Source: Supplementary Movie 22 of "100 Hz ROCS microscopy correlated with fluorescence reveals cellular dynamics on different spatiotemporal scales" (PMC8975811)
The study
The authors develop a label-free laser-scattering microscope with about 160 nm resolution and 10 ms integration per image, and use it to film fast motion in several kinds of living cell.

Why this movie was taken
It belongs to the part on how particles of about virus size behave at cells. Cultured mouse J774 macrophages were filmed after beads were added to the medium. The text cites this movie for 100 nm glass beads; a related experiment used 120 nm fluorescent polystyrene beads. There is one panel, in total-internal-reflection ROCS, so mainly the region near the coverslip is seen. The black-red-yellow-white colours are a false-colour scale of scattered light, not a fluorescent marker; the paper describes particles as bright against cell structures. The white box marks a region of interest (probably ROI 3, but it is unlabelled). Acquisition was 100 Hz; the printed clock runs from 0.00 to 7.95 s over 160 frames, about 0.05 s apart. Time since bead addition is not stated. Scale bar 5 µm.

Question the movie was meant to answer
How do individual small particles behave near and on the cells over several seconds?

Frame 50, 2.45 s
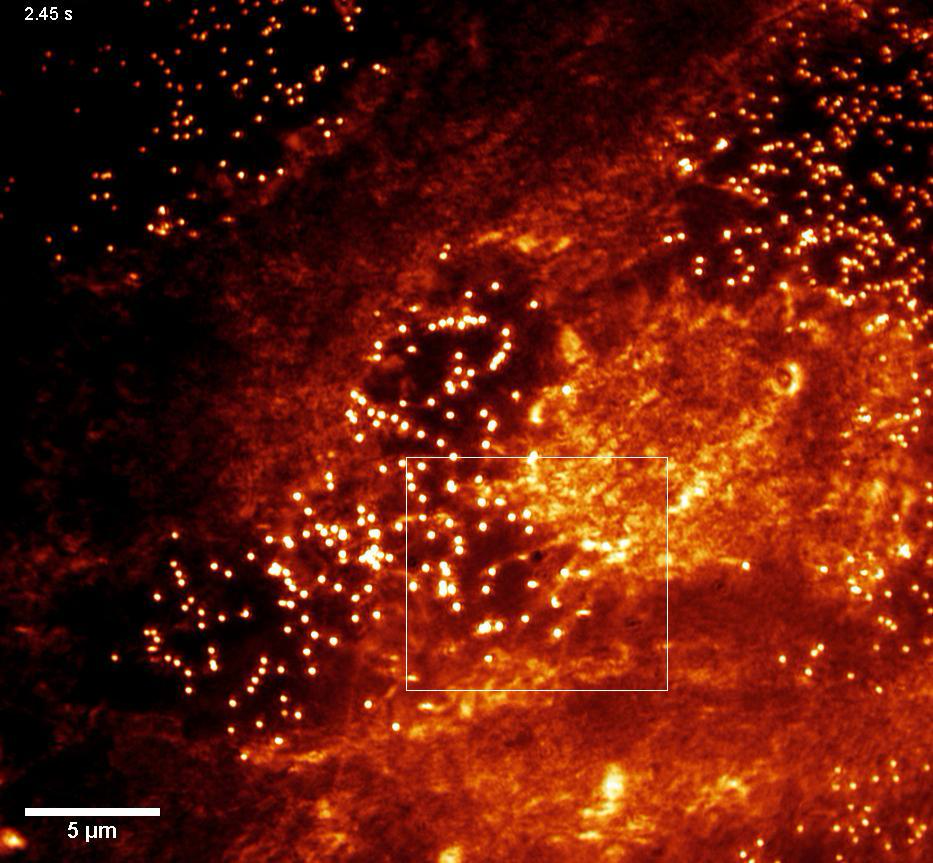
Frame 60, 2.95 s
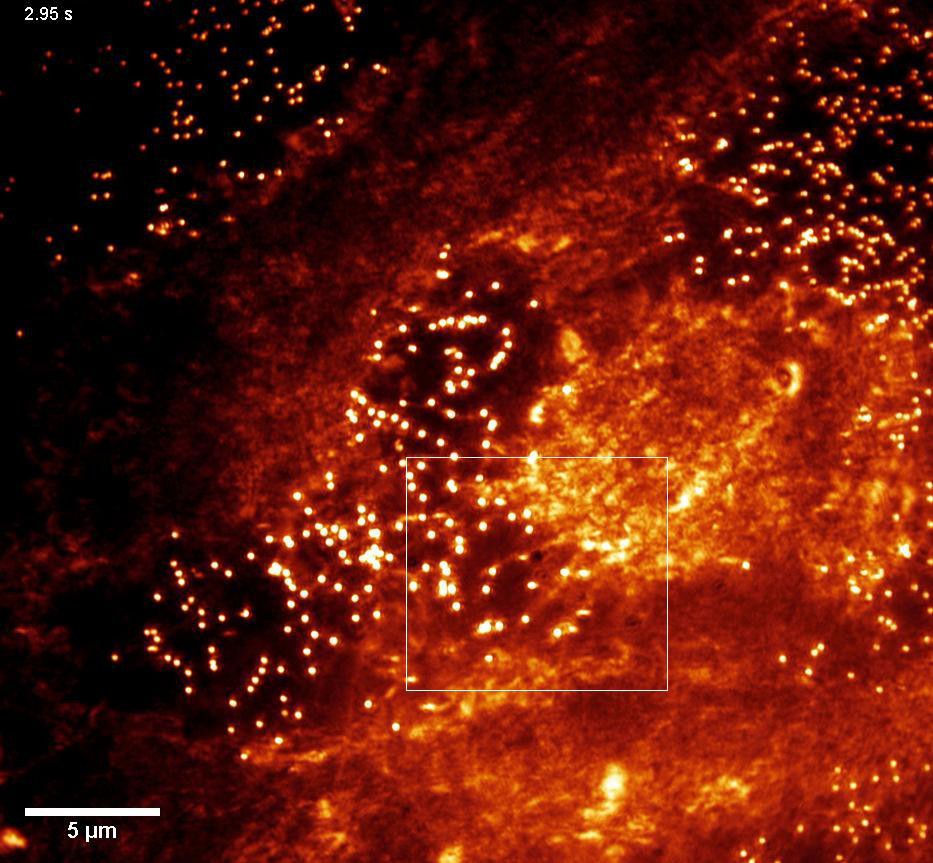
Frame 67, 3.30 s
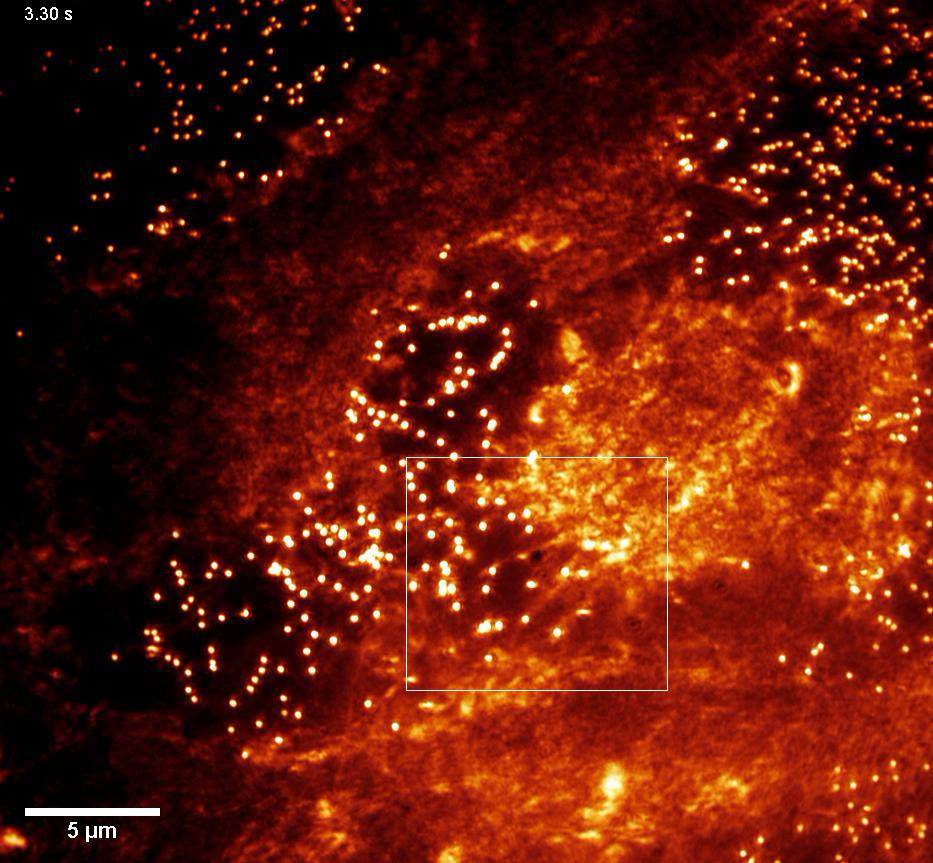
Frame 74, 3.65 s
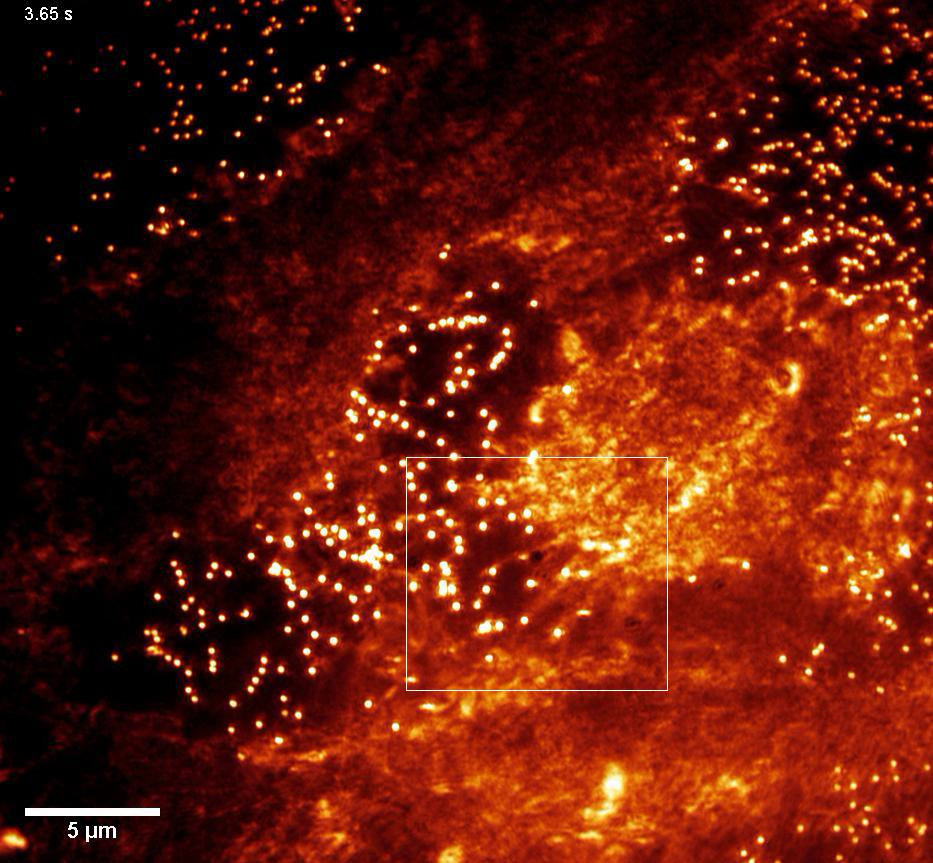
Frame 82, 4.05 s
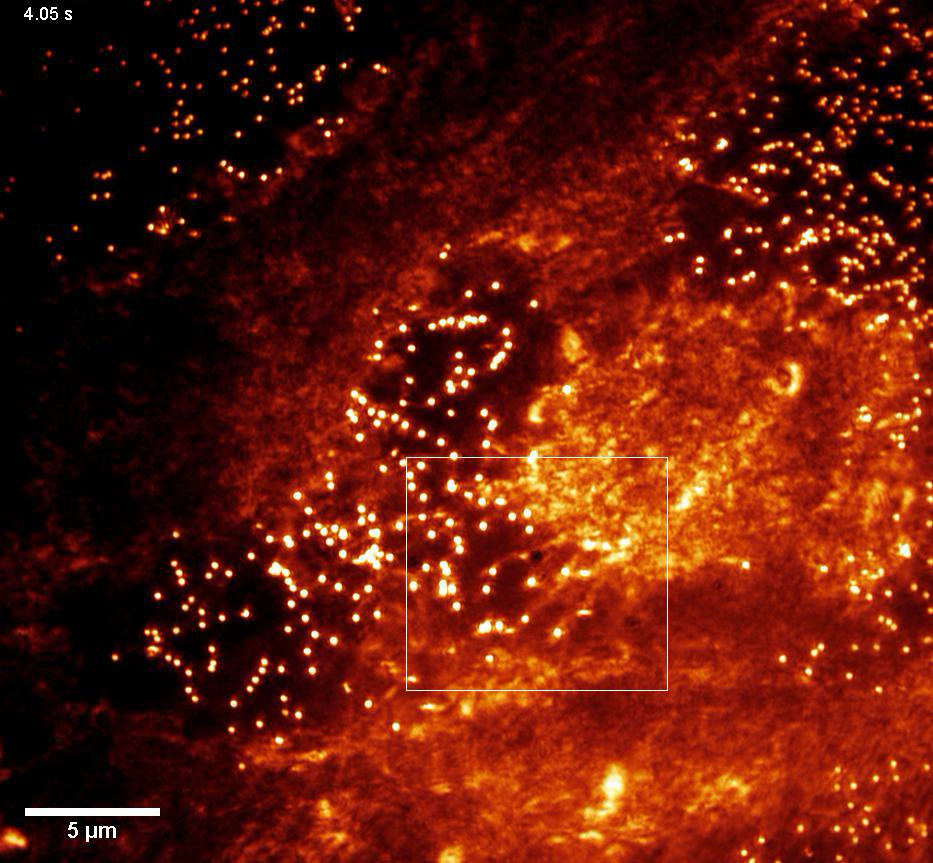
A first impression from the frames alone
Wandering beads stay visible near the glass for many consecutive frames, suggesting confinement in height without lateral binding. Seen: single probable beads are followed almost continuously over about 7-13 frames, stepping a few tenths of a micrometre, while staying bright. Established: an evanescent field is shallow, a free 100 nm bead should cross such a depth in tens of milliseconds, and gravity is negligible for a bead this small. Inference: even on the five-times-shorter clock, the visits seem long for free excursions into the field. Beads may diffuse in a thin layer: a cleft under the cell, a weak attractive layer on coated glass, a glycocalyx, or an optical pull toward the glass. This would be a third state between free and bound that gives two-dimensional search before capture.

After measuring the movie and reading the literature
Wandering beads linger near the glass beside cells
In one recording, 18 of 86 tracked wandering beads stayed visible near the coverslip beside macrophages for 10 or more frames, more than the open-water simulations tried, but nothing measured shows what keeps them there, and the movie's clock is contradicted by a sister movie made of the same frames.

What is missing comes first. No cell-free glass, power series, raw unclipped intensity or independent recording was available, so the cause of the long visits is untested. All counts come from one recording.

Many beads beside these macrophages hold still; a few wander. Two of the reader's three examples hold up. The bead beside the curved membrane feature is followed for 13 consecutive frames with steps of 0.11-0.58 um, and tracks of 8-18 frames occur along the margin in the box. The third, left of the box, breaks into short flashes beside bound clusters. 'Staying bright' is true of the first example, near display saturation, but many tracks dim severalfold and recover.

Is this longer than chance? I simulated beads diffusing near a wall in a decaying light field and passed them through the same tracking. Of 86 tracks lasting at least 4 frames, 18 (21%) reach 10 frames. Open-water models with contiguous exposure give at most about 10%; shuffled frames give one track. Two results speak against a firm excess. Counted over all 577 tracks, including single-frame flicker, open models largely match the movie. And a 0.4 um ceiling gives 35% in one version but only 9% in a dimmer, shallower one, so a ceiling is neither required nor sized. A low overhang, a deeper visible layer and a sticky layer all remain possible; the sticky layer is not needed if frames are 10 ms apart, because steps are then roughly water-like.

Timing is the unexpected problem. Movies 22, 23 and 25 contain the same frames one for one, but two clocks read 50 ms per frame and one reads 10 ms. Fluorescence flashes every tenth frame, the stated 2 Hz only at 50 ms. Yet the smear of moving beads argues against 10 ms snapshots every 50 ms. Either the frames are contiguous 10 ms images and two clocks are wrong, or they are roughly 50 ms averages and diffusion is several times slower than in water. I lean only slightly to the former. The visit-length comparison is unaffected, because time and diffusion rescale together. The match with movie 25 also suggests fluorescent 120 nm polystyrene beads rather than 100 nm glass.

The source paper draws one wandering track in Fig. 6f but analyses only bound beads. Near-wall behaviour in evanescent light and mixed free and confined virus motion on cells are known. What is left as new is a visit-length count with an unexplained tail.

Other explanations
(a) Open half-space with a deeper or brighter visible layer than modelled, or no real excess, likelihood 0.33. FOR: stated imaging depth 0.2-0.3 um; decay length 0.25 um already matches 7-frame survival (0.097/0.259 = 0.37); all-track fractions largely match. AGAINST: 10- and 13-frame survival among >=4-frame tracks is short there (0.07, 0.03 against 0.21, 0.09); decay lengths I calculate for NA 1.40-1.45 at 405 nm are only about 0.06-0.07 um.

(b) Weak attractive or glycocalyx layer with lateral sliding, likelihood 0.12. FOR: event 1 stays bright; on the 50 ms clock D would be several times below water. AGAINST: on the 10 ms clock lateral motion is not slowed; brightness often collapses within one track. Untested on passivated glass.

(c) Tracking errors, flickering bound beads or transient binding as main cause, likelihood 0.09. FOR: crowded field; event 3 fails; one 19-frame track has five zero-length steps; shuffled linking still gives 7 tracks of >=7 frames where the data have 32. AGAINST: at >=10 frames shuffled gives 1 against 18; 16 survive removal of stuck runs.

(d) Optical pull toward the glass, likelihood 0.01. About 1 mW over a wide field, 0.3 W/mm^2, which I judge far too weak (inference). Untested by power.

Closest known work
NEAREST: PMC8975811 (source; opened). Same recording, wandering track drawn in Fig. 6f; no residence-time or height analysis.

PMC3433388 (opened, passages): evanescent-wave particle velocimetry. Same: near-wall particles, brightness falls with height, visible depth (310 +/- 50 nm) about three times the penetration depth (105 nm); cites near-wall hindered diffusion experiments (not opened). Differs: microchannel flow, no cells.

PMC9412521 (opened, passages): herpes simplex virus on cells, switching between immobile, confined and free motion set by surface glycosaminoglycans. Same idea of surface search. Differs: landed virions, 25 frames/s, fast/slow cutoff 0.01 um^2/s, far slower.

LEFT AS NEW: only a visit-length count for unbound beads beside macrophages in one recording, with an unexplained tail.

Seen in search only, not opened: PMC4964612 (earlier ROCS), PMC13507399 (papillomavirus at the glycocalyx).

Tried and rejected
First crop missed event 1 and was redone. First mobile-spot filter was dominated by bound-bead flicker and was replaced by gap masks plus a median-step criterion. First simulation was too dim (median brightness about 150 against 354); bead profiles suggested peaks about 1.2-3.4 times the display ceiling and the signal was raised. Snapshots of 10 ms every 50 ms were rejected by smear although their visit tail is closer to the data than the D0 = 6 open contiguous runs. The upper-left field was tried as a more open comparison, but its 12 tracks have small steps and compact spots, suggesting bound-bead flicker, so it is not a control. Depth and brightness were varied, not fitted; no confidence interval or ceiling height is claimed. No further measurement was run for this revision (no tool calls left).

